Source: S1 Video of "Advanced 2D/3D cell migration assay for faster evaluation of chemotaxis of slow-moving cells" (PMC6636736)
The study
The authors add two cell-repellent PEG hydrogel barriers to a commercial chemotaxis slide, enclosing cells in a strip (the "migration arena") between two reservoirs. Chemicals diffuse through the hydrogel, but cells cannot enter it. Cell positions at the start and end are compared to test for directed movement, and several growth factors are screened on primary skin cells.

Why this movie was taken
It is a time-lapse example of the assay with normal human epidermal keratinocytes (nHEK, primary, untransfected) on a fibronectin-coated 2D surface. TGFα rises from 0 to 10 ng/ml in the direction of the white arrow (upwards). The caption does not say whether basal or complete medium was used. Single panel, phase contrast, no fluorescent marker; the barriers border the arena at top and bottom. One frame every 10 min for 24 h, with a printed clock. Scale bar 200 µm; the paper gives a nominal arena width of 400 µm, but the printed bar implies a wider one.

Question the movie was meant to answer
How do keratinocytes move and distribute themselves in the arena over 24 h in a TGFα gradient, and what do they do at the barriers?

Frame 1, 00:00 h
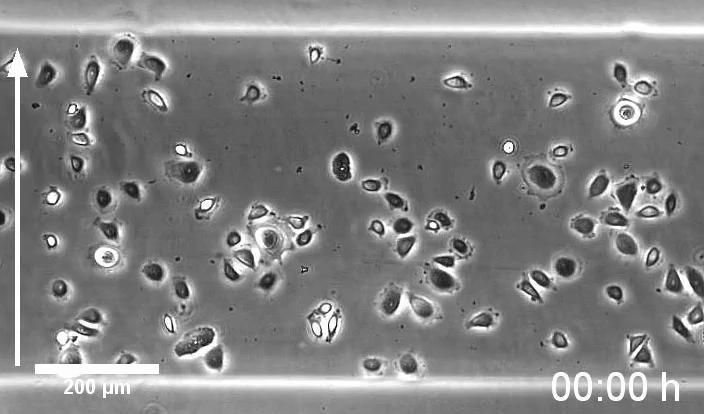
These are primary human epidermal keratinocytes, the cells that crawl across a wound bed to re-cover skin. On fibronectin they grip through integrins and advance by pushing out actin-driven lamellipodia. TGFα, which keratinocytes also make themselves, binds the EGF receptor; in other work this signalling raises their motility and supports proliferation. The experiment asks whether a TGFα gradient also steers them: chemotaxis would shift the population toward the high-TGFα barrier, whereas faster but undirected crawling (chemokinesis) would not. The hydrogel passes the factor but gives cells no foothold, so arriving cells should have to stop, turn or slide along it.

At the start the cells have attached but are only modestly spread, mostly compact ovals or teardrops, some with short protrusions that show no obvious common direction. The population is mixed: a few broad, flat cells with wide lamellae are possibly more differentiated, while small, rounded, bright cells are thicker and probably loosely attached, dividing or dying. Many cells sit singly, others in loose groups, including several around one large flat cell. They lie somewhat more densely in the low-TGFα half, and the region near the high-TGFα barrier is sparse in mid-arena, so later redistribution must be judged against this uneven start. The gradient itself is invisible, and a single frame cannot reveal movement.

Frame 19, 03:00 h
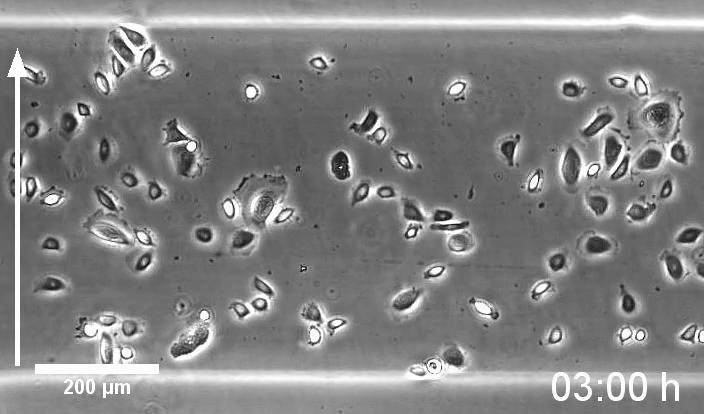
The keratinocytes are now crawling vigorously, but the population shows no clear net shift toward high TGFα. Small cells repeatedly change shape and swap neighbours within half an hour. They probably re-polarise as lamellipodia form and collapse, so speed alone does not indicate steering. A dark oval cell in mid-arena and a granular cell near the low-TGFα barrier hardly move, possibly because they are differentiated or dying.

Large cells cycle between contraction and spreading: one on the left flattens, rounds up by 01:30, then re-spreads and elongates without dividing. This fits actomyosin contraction overcoming adhesion before integrin grip is rebuilt, and it corrects my earlier note, since a rounded, bright cell need not be dividing or dying. The large cell in the left group fans out a ruffled lamella while several of its small neighbours disperse.

Several cells now crowd beside the high-TGFα barrier on the left, but others sit against the low side and none visibly crosses. The gradient may still be forming.

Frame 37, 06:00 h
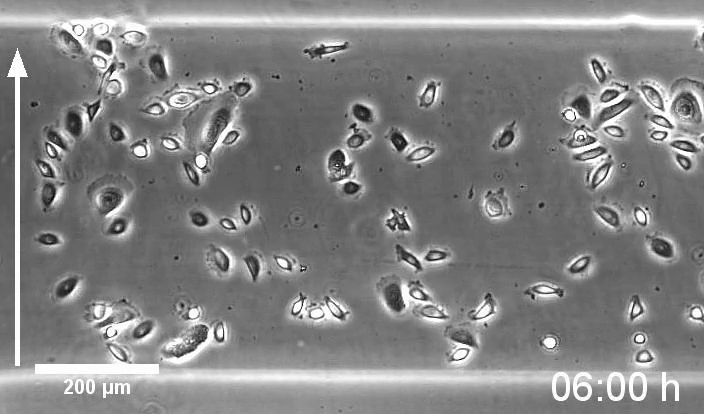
The large flat keratinocyte left of mid-arena has become a directional crawler, covering roughly 140 µm toward the high-TGFα side in three hours. Its ruffled lamella leads and its nucleus trails, as expected when actin polymerisation drives the front while myosin pulls in the rear. This weakens my suggestion that such cells are more differentiated. A small cell stays against its flank and rear throughout, perhaps through cadherin contacts. After meeting another cell group it elongates and keeps advancing.

Proliferation now adds to cell numbers. Left of mid-arena, one small cell rounds up by 04:00, splits by 05:00, and its daughters are spreading again by 06:00. At the low-TGFα gel a cell already round at 03:00 splits at 04:10, and its daughters re-spread at the edge by 05:00.

The cells' average drift, about zero in the first three hours, is now about 5 µm/h up the gradient, and the high-TGFα half looks fuller. This could be early chemotaxis. But another large cell, on the right, moves mostly sideways, and the uneven start prevents a firm conclusion. Cells still gather against the high-TGFα barrier on the left, without visible entry into the gel. The granular and dark oval cells remain nearly fixed.

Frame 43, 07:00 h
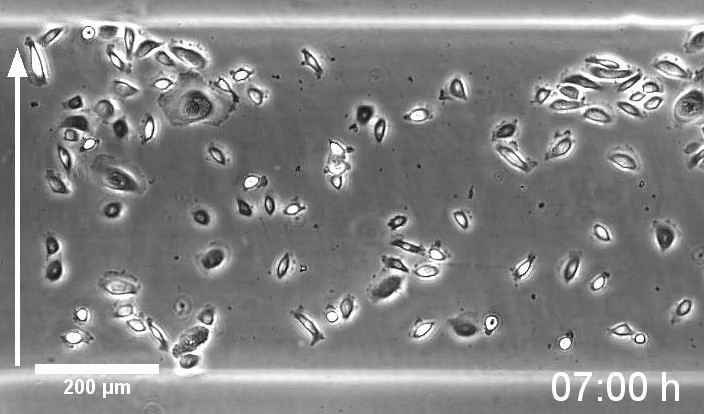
Some keratinocytes are making persistent runs toward high TGFα, but not all follow. Right of mid-arena, one pushes ruffles ahead, pulls into a compact, bright body by 06:30, then re-elongates beside a nearly stationary dark cell, ending about 80 µm closer to the high-TGFα side. This fits protrusion followed by myosin-driven retraction of the rear. Farther right, two cells touch by 06:20 and part: one advances about 90 µm up the gradient, while the other drifts sideways and slightly down it. Contact may re-polarise cells, so neighbours could influence direction alongside any TGFα cue.

The large left crawler narrows, then fans its lamella out again, moving obliquely about 50 µm; another large cell below it becomes elongated. The loose right-hand column gathers into a band nearer the high-TGFα side. This strengthens the hint of upward bias, but an isolated cell near that barrier retreats slightly. Cells at the left of the barrier still do not visibly enter the gel.

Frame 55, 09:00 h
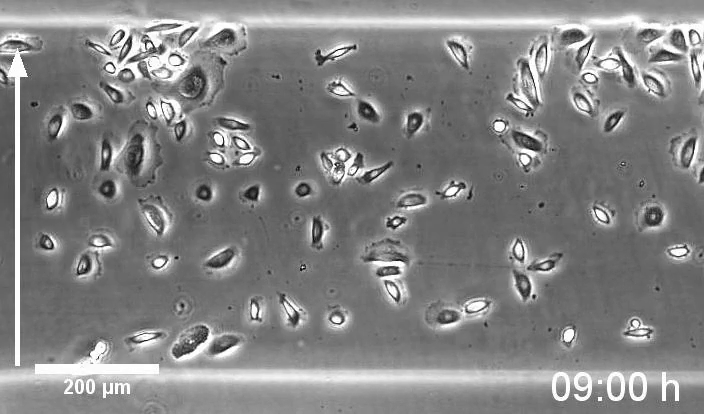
The population is now shifting visibly toward high TGFα. The loose right-hand band has reached that barrier, where cells crowd together or align without visibly entering the gel. The low-TGFα barrier gains no comparable crowd. Trapping alone should fill both sides, so this favours chemotaxis, though without a no-gradient control it isn't proof.

Large keratinocytes make the steadiest runs: one in the left half advances obliquely about 120 µm, mostly up the gradient. A large cell below mid-arena opens a crescent lamella toward high TGFα and advances about 50 µm. EGF-receptor signalling may be biasing actin assembly toward such fronts. The dark oval mid-arena cell, in contrast, stays fixed while neighbours crawl around and against it, so it is probably differentiated or dying, as I suspected. The granular low-side cell also remains fixed.

Proliferation continues at both edges. At the high-TGFα gel a rounded cell splits at 07:10, and near the low gel a sphere splits about 09:00.

Small cells near left mid-arena gather, disperse and regroup, suggesting transient adhesions. Arrivals remain patchy, with few cells along the middle of the high-TGFα barrier, so starting positions and neighbours probably still matter.

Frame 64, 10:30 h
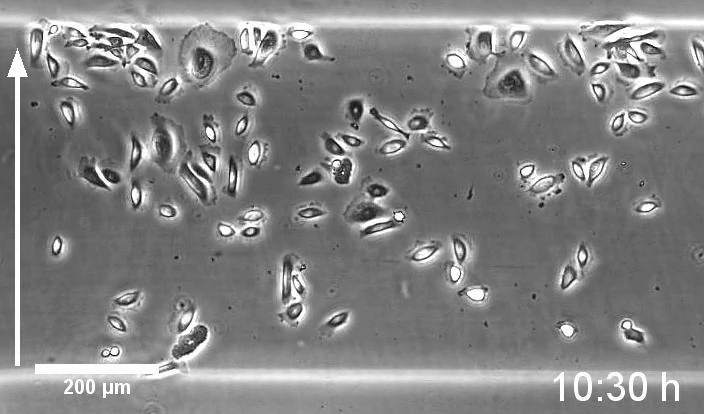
The keratinocytes still gain ground toward high TGFα, but as a biased wander rather than a march. The large lower-mid-arena cell climbs about 70 µm with small neighbours alongside, and a ruffled cell on the left advances about 80 µm obliquely. In contrast, the large left crawler now goes mostly sideways, still flanked by a small cell, and a dark cell on the right backs about 70 µm down the gradient. Three touching cells lower right separate, two going one way and one the other. Each cell's ends probably differ only slightly in EGF-receptor occupancy, so contacts and spontaneous re-polarisation can override the cue.

At the high-TGFα barrier the crowds persist, with many cells elongated along the gel edge. Two cells from the sparse middle join the left crowd, suggesting that sliding or cell contact adds to the patchiness. One elongated cell reaches the low-TGFα barrier and aligns there, so the gel edge alone can orient cells, but no crowd follows it.

Near the low barrier, the sphere that split about 09:00 leaves two small, unequal round bodies that do not re-spread, so that division probably failed or its products died.

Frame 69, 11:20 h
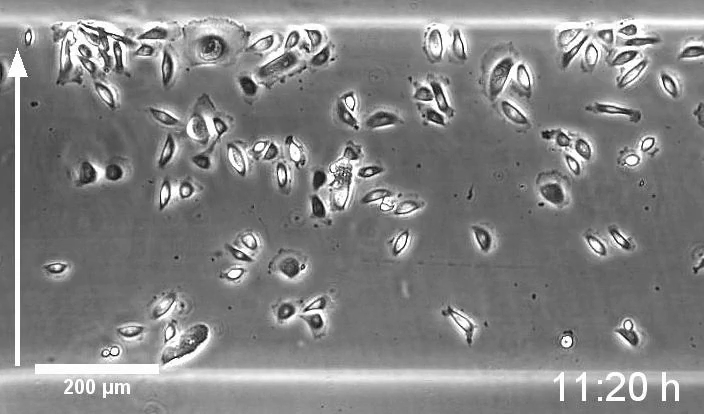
At the high-TGFα barrier, the gel blocks forward travel but not crawling. Two keratinocytes slide 80-95 µm along its edge into the sparse middle, supporting the earlier suggestion of sliding and showing that it can fill gaps as well as build crowds. The large flat cell between the left crowds presses up to the gel and spreads its lamella sideways, probably because integrins find fibronectin there but no hold on PEG.

Away from the edge, attraction or adhesion between cells may compete with the gradient: right of mid-arena, two cells climb about 40 µm and gather with one that descends about 50 µm. The large left crawler compacts by 11:00, then pushes a new lamella toward high TGFα, so contraction seems to reset its sideways course. Below the right crowd, another cell rounds up and re-elongates parallel to the gel without touching it. One low-side cell drifts about 50 µm down-gradient, so the bias remains loose.

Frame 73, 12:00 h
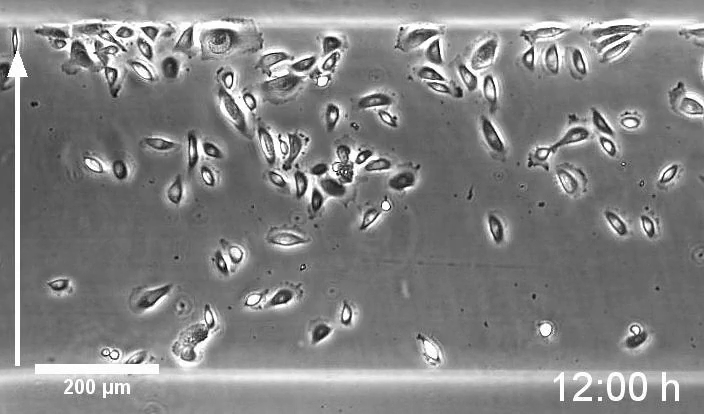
The high-TGFα side remains the more crowded, but the keratinocytes there now mostly redistribute. The left and right crowds loosen along the gel edge, and between them a compact cell flattens against it with a broad lamella, probably as integrins find room on the remaining fibronectin. A nearby large cell on the right moves about 40 µm obliquely toward the gel, while another large cell, between the crowds, backs about 35 µm away from it. The large left crawler stretches into a spindle and moves about 60 µm obliquely up-gradient, confirming its turn from the sideways course.

The bias is still easily overridden: a cell below the right half of this barrier retreats about 50 µm, and two others reach the low-TGFα barrier, one after roughly 65 µm. In mid-arena, small cells gather around the fixed dark oval cell, now granular and probably dying, as a neighbour spreads out from beneath it.

One low-side cell rounds up, re-spreads and rounds again without dividing. The granular cell at the low barrier bends and shortens, so it is less inert than I suggested.

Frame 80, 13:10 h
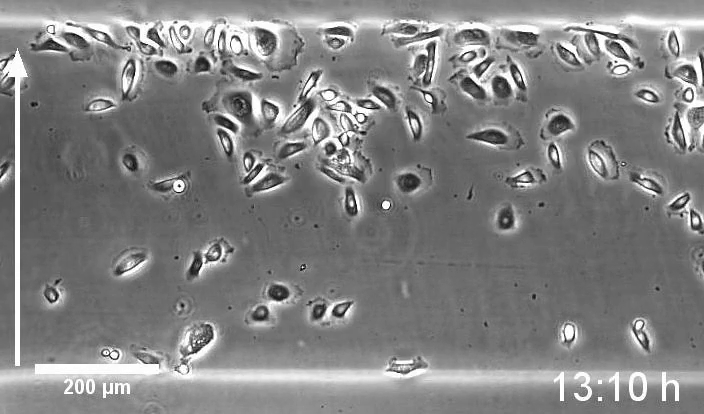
The keratinocytes are gathering as strongly as they are climbing, and the two behaviours now compete. One low-half cell climbs about 90 µm and draws alongside another; a second advances about 70 µm obliquely up-gradient. Yet the large cell that had been backing away from the high-TGFα gel retreats about 55 µm further, as small cells pack tightly around its new position. Adhesion or local signals may explain this, possibly including self-made EGF-receptor ligands. The large left crawler fans from a spindle into a broad lamella by 12:40 and stalls, its protrusion no longer producing much net travel.

Around the fixed mid-arena granular body a broad, ruffled cell now spreads, so "probably dying" is uncertain: the body may have recovered, or a neighbour may have spread beneath dead material.

At the high-TGFα gel, the big flat cell slides about 60 µm into the gap. At the low barrier, a cell rounds up, then flattens along the edge, so edge alignment needs no high TGFα.

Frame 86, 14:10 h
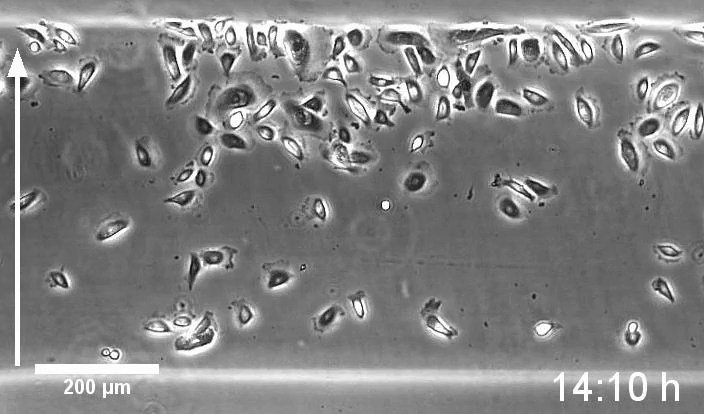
Keratinocytes treat the two barriers differently: they stay along the high-TGFα gel but leave the low one. The cell flattened on the low edge rounds up by 13:20, peels away and climbs about 80 µm with a ruffled lamella leading. A neighbour farther left also leaves this edge to join the granular cell, so the low edge ends nearly empty. The gel edge alone can align a cell but evidently does not hold it, which strengthens the case for a TGFα-dependent bias. At the high side, cells spread lengthwise and fill most of the mid-arena gap.

Proliferation continues. A rounded cell left of mid-arena blebs and splits by about 13:30-13:40, as expected of cortical contraction in late mitosis, and its apparent daughters have flattened by 14:10.

The tight gathering around the large cell that had backed away from the gel loosens within the hour while that cell spreads a broad lamella, so these contacts look weak and transient. The large left crawler remains stalled, swinging its lamella.

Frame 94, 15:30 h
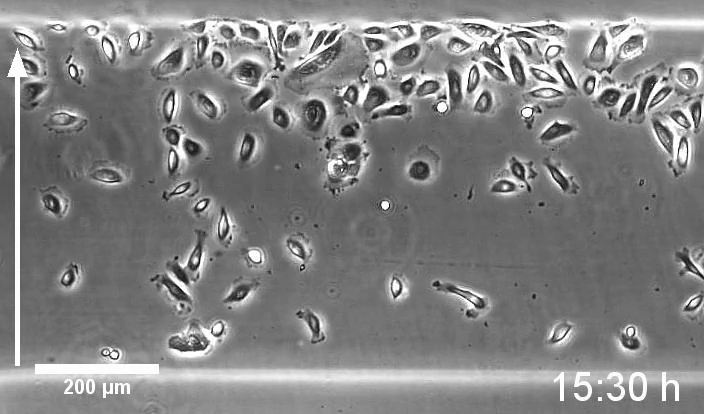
The climb slows sharply: the keratinocytes' average drift falls from roughly 10 µm/h up-gradient to about 3 µm/h, too little to tell from none. Nearly 80% of the area they cover already lies in the high-TGFα half, so fewer remain to climb. A large cell on the right still climbs about 80 µm to the gel, joining the right group to the central crowd in a nearly continuous belt several cells deep. Later arrivals probably find the edge occupied. A far-left cell climbs about 90 µm, and small cells leave the granular low-side cell upward, but another far-left cell drops about 70 µm.

In the low half, two cells near each other go opposite ways: one climbs about 55 µm while the other runs about 130 µm obliquely down-gradient, passes it near 15:20 and rounds up. Another stretches into a spindle with protrusions at both ends, possibly two fronts competing before one dominates.

At the barrier, the big flat cell extends its thin lamella away from the gel. The mid-arena granular body stays within about 15 µm of its original place while a dark-centred, ruffled cell spreads around it; this favours a living neighbour crawling over or engulfing dead material over recovery. Two bright, rounded cells below the belt could be contracting or entering mitosis.

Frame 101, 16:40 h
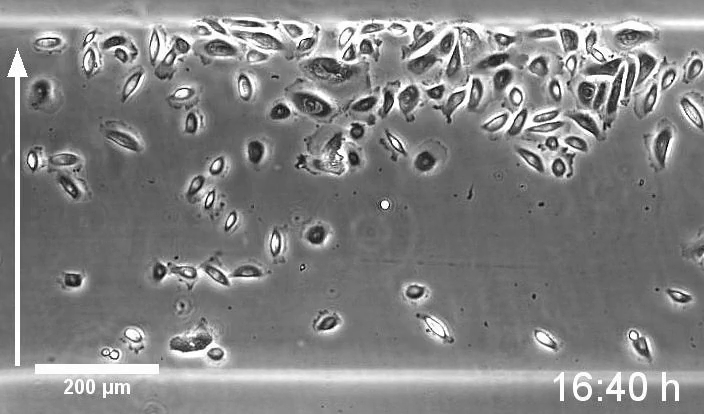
The climb has partly stalled away from the barrier, where many keratinocytes now wander. In the left half, five small cells travel as a loose file, drifting together about 50-90 µm obliquely down-gradient, possibly coordinated by contact or local signals. On the far left, two cells pass in opposite directions, each covering about 60 µm. Another returns roughly 95 µm to the low-TGFα edge, while four low-half cells line up across the gradient. One guess is that the dense belt takes up TGFα through EGF receptors and weakens the cue behind it.

The belt thickens on the right as a small group climbs into its lower margin and some members spread back from it, probably for lack of free edge. The big flat cell rounds into an oval slightly off the gel as neighbours occupy the edge.

The two-ended spindle drifts about 60 µm down-gradient, then shortens abruptly around 16:30, as if the losing front collapsed. Neither rounded cell below the belt remains obvious, and I cannot confirm a division.

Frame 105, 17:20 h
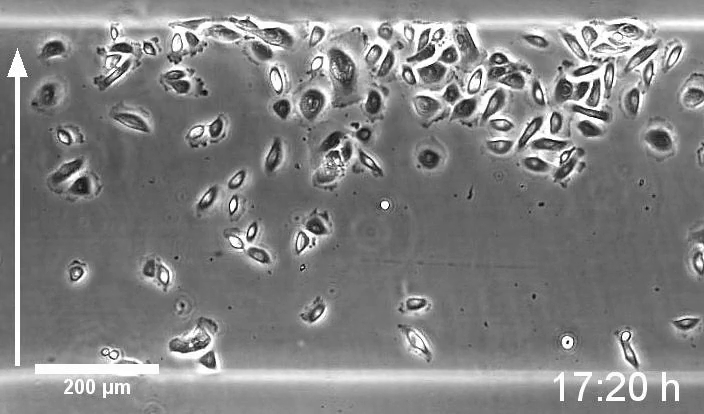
The keratinocytes show little net climb in these 40 minutes, and contact with neighbours steers many of them as strongly as TGFα. The loose file in the left half drifts another 30-40 µm, mostly sideways, keeping its spacing. The low-half row breaks up: two cells climb about 30 and 65 µm and meet one descending file member, while another file member pairs with a ruffling dark cell. Below the high-TGFα crowd, a cell descends about 65 µm to join a neighbour, yet a far-left cell climbs a similar distance. Brief adhesion or local signals could explain such pairings.

The belt opens along its right half, leaving one cell on a stretch of gel edge, which weakens my guess that cells spread back for lack of free edge. The big flat cell swings its long axis toward the gradient axis.

One low-side cell flattens along the low barrier. Another rounds into a sphere by 17:10 without visibly dividing; mitosis or detachment is possible.

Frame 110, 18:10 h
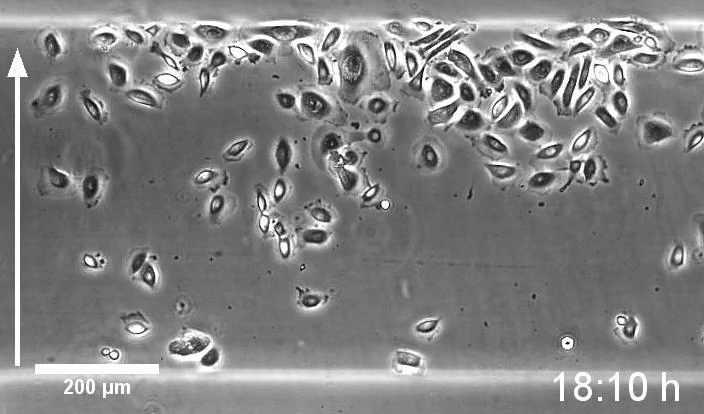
The keratinocytes keep the high-TGFα gel occupied while those behind it still show no common climb. Along that gel, cells spread out into the stretch that had opened in the right half, so the opening was temporary. Many pack side by side as narrow spindles, probably shaped by crowding.

Contact seems to organise the stragglers. The loose file shifts about 45-70 µm across the gradient and tightens into a near end-to-end chain, perhaps through transient adhesions. A touching pair above it separates, yet both cells descend, by about 40 and 70 µm, so parting does not restore up-gradient travel. A far-left cell, by contrast, climbs about 60 µm.

At the low gel, the flattened cell peels off and climbs about 60 µm behind a ruffled lamella, again showing that this edge doesn't hold cells. Another elongated cell replaces it, contracting against the gel, so arrivals continue without accumulation.

Dark, motile cells close in around the mid-arena granular body until only a bright patch shows between them, further favouring inert material over recovery.

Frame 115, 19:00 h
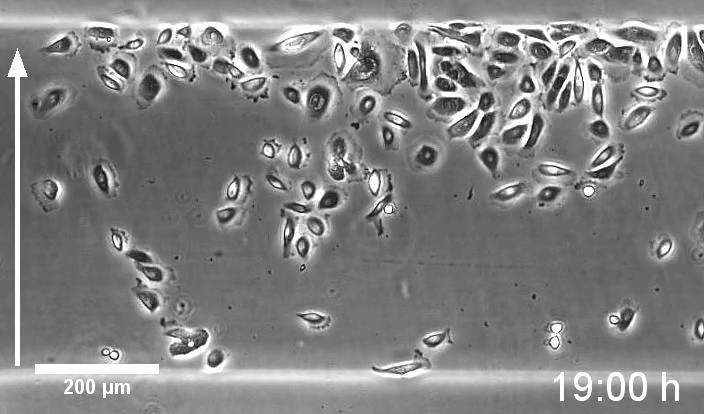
A keratinocyte completes division far from the crowd, near the low-TGFα barrier. A rounded cell there elongates by 18:30, pinches at 18:40 and leaves two round daughters by 18:50. It is probably the sphere I left open between mitosis and detachment, so mitosis now looks right. Another cell rounds up below the right belt, with its fate unclear.

Migration resumes only locally. Low on the left, two cells climb about 40-55 µm and form a four-cell file with a slow pair, while the mid-arena chain collapses into a loose cluster without climbing. Contacts therefore look transient and easily rearranged. Nearby, a small cell's broad tether thins and retracts by 19:00, freeing it. A dark cell pulls away from the granular mid-arena body, which stays where it has lain since the start, so neighbours crawl over it rather than carry it off.

The granular low-side cell pushes out a ruffled lamella, confirming that it is alive. Beside the low gel, the contracted cell stretches to about 95 µm along the edge. The high-TGFα belt remains dense.

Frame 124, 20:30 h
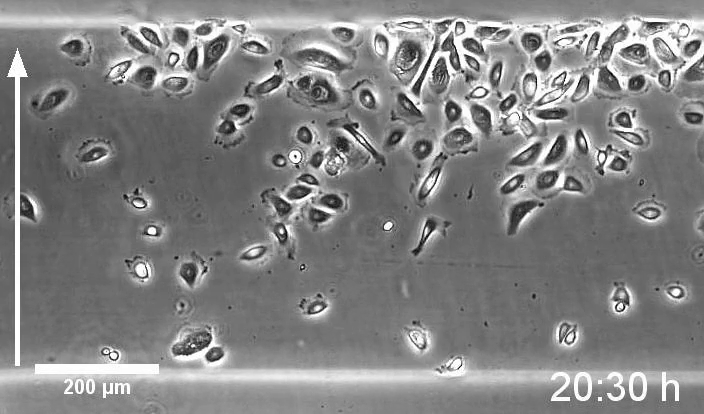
Keratinocytes in the low-TGFα half are climbing again, which weakens my guess that uptake by the belt blunts the cue behind it. On the right, two climb about 65 µm each. On the left, the four-cell file loosens as its leading cells climb about 50-70 µm.

Nearer the belt there is no such climb. The mid-arena cluster merely reshuffles, two cells slip down from the left crowd, and the right belt's lower margin spreads about 40 µm down-gradient, probably through crowding.

At the low barrier, the stretched cell contracts by 19:30, then climbs about 50 µm as a neighbour takes its place. The new daughters re-spread side by side.

Within the cluster, two flattened cells part through a thin bridge at 19:30; neither had rounded, so this is probably stretched adhesion rather than division. A cell just above has stayed spherical since 19:10 without dividing, so mitosis or death remains possible. Another cell drags a bright round body, which had lain still in mid-arena for hours, about 35 µm down-gradient and drops it by 19:40; it is probably debris.

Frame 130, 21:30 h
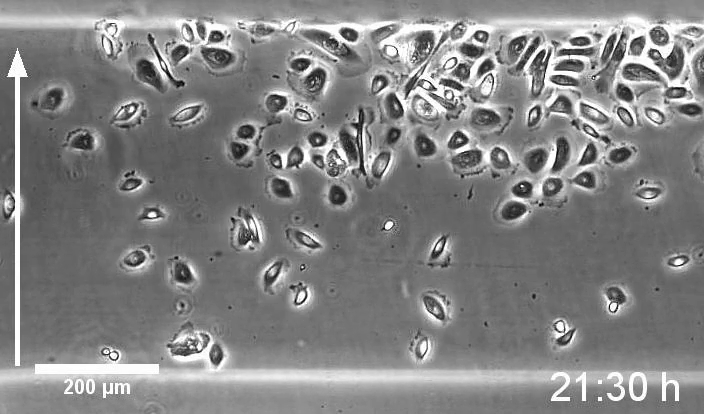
Keratinocytes near the low-TGFα side keep climbing while those behind the belt mostly disperse or drift down, so position and neighbours seem to modulate the response. Two low-side cells climb obliquely about 55-60 µm, one peeling off the low gel, and a far-right cell climbs about 50 µm. By contrast, two cells leave the left crowd and descend about 50-70 µm, and the lower mid-arena cluster loosens as several members slip down-gradient. Crowding or contact repulsion could drive this, or the cue could be shallower there.

Contact still attracts too: a ruffled cell moves about 75 µm across the gradient to join the upper cluster. The sphere in that cluster apparently re-spreads without dividing, so it was probably a reversible contraction, not mitosis or death.

Within the belt, several cells stack in parallel across the gradient, probably aligned by crowding. A broad granular cell flattens about 55 µm lower, with small, bright cells around it. The right group's lower margin stops spreading.

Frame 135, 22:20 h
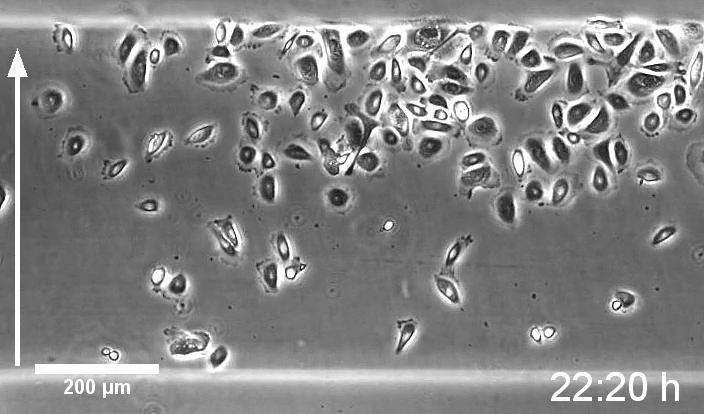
The keratinocytes mostly reorganise locally, with no net climb as a population. In the right crowd, the parallel stack breaks up from about 22:00 and its cells point in several directions. Crowding alignment is therefore transient, not a fixed epithelial order. One former stack neighbour extends a ruffled lamella down-gradient into the adjoining gap.

Below the belt, a small cell swings its ruffled front from down-gradient through sideways to up-gradient within about 20-30 minutes while barely advancing. Re-polarisation can thus precede travel, and TGFα may have biased the new front. A far-right cell climbs about 50 µm, whereas one in the left half descends obliquely about 65 µm.

At the left end of the high-TGFα gel, two cells part, one sliding about 70 µm outward. A long spindle nearby shortens abruptly by 22:00, as if adhesion gave way to contraction.

In the central crowd, a cell rounds into a bright sphere by 22:10, possibly entering mitosis, but has not split. Near the low barrier, two neighbours round up together; they are the daughters of the 18:40 division, still side by side, so this is not a new division.

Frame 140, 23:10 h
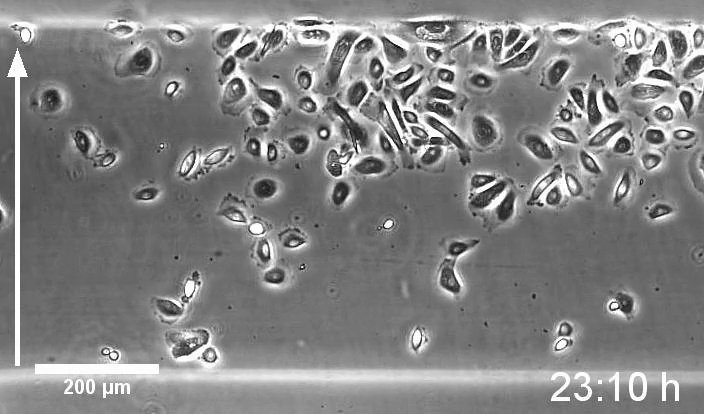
The keratinocytes still occupy the high-TGFα side, but this interval is dominated by shape changes and partner swapping rather than a collective climb. The bright sphere in the central crowd elongates from 22:30 and becomes a long, dark spindle by 23:10 without splitting, so my suggestion that it was entering mitosis looks wrong; reversible contraction fits. It joins other newly stretched cells lying obliquely in parallel, probably aligned by crowding.

Below the belt, a contracted cell re-spreads while moving about 55 µm down-gradient. Three nearby cells draw into a compact cluster, perhaps through transient adhesion. On the left, two cells also drift obliquely downward about 45-60 µm.

Away from the crowd, two cells climb about 40-50 µm, while a pair separates and one member rounds up, its fate unclear. The two rounded neighbours near the low barrier re-spread and swivel around each other. At the high-TGFα gel, the outward-moving left cell slides another 65 µm.

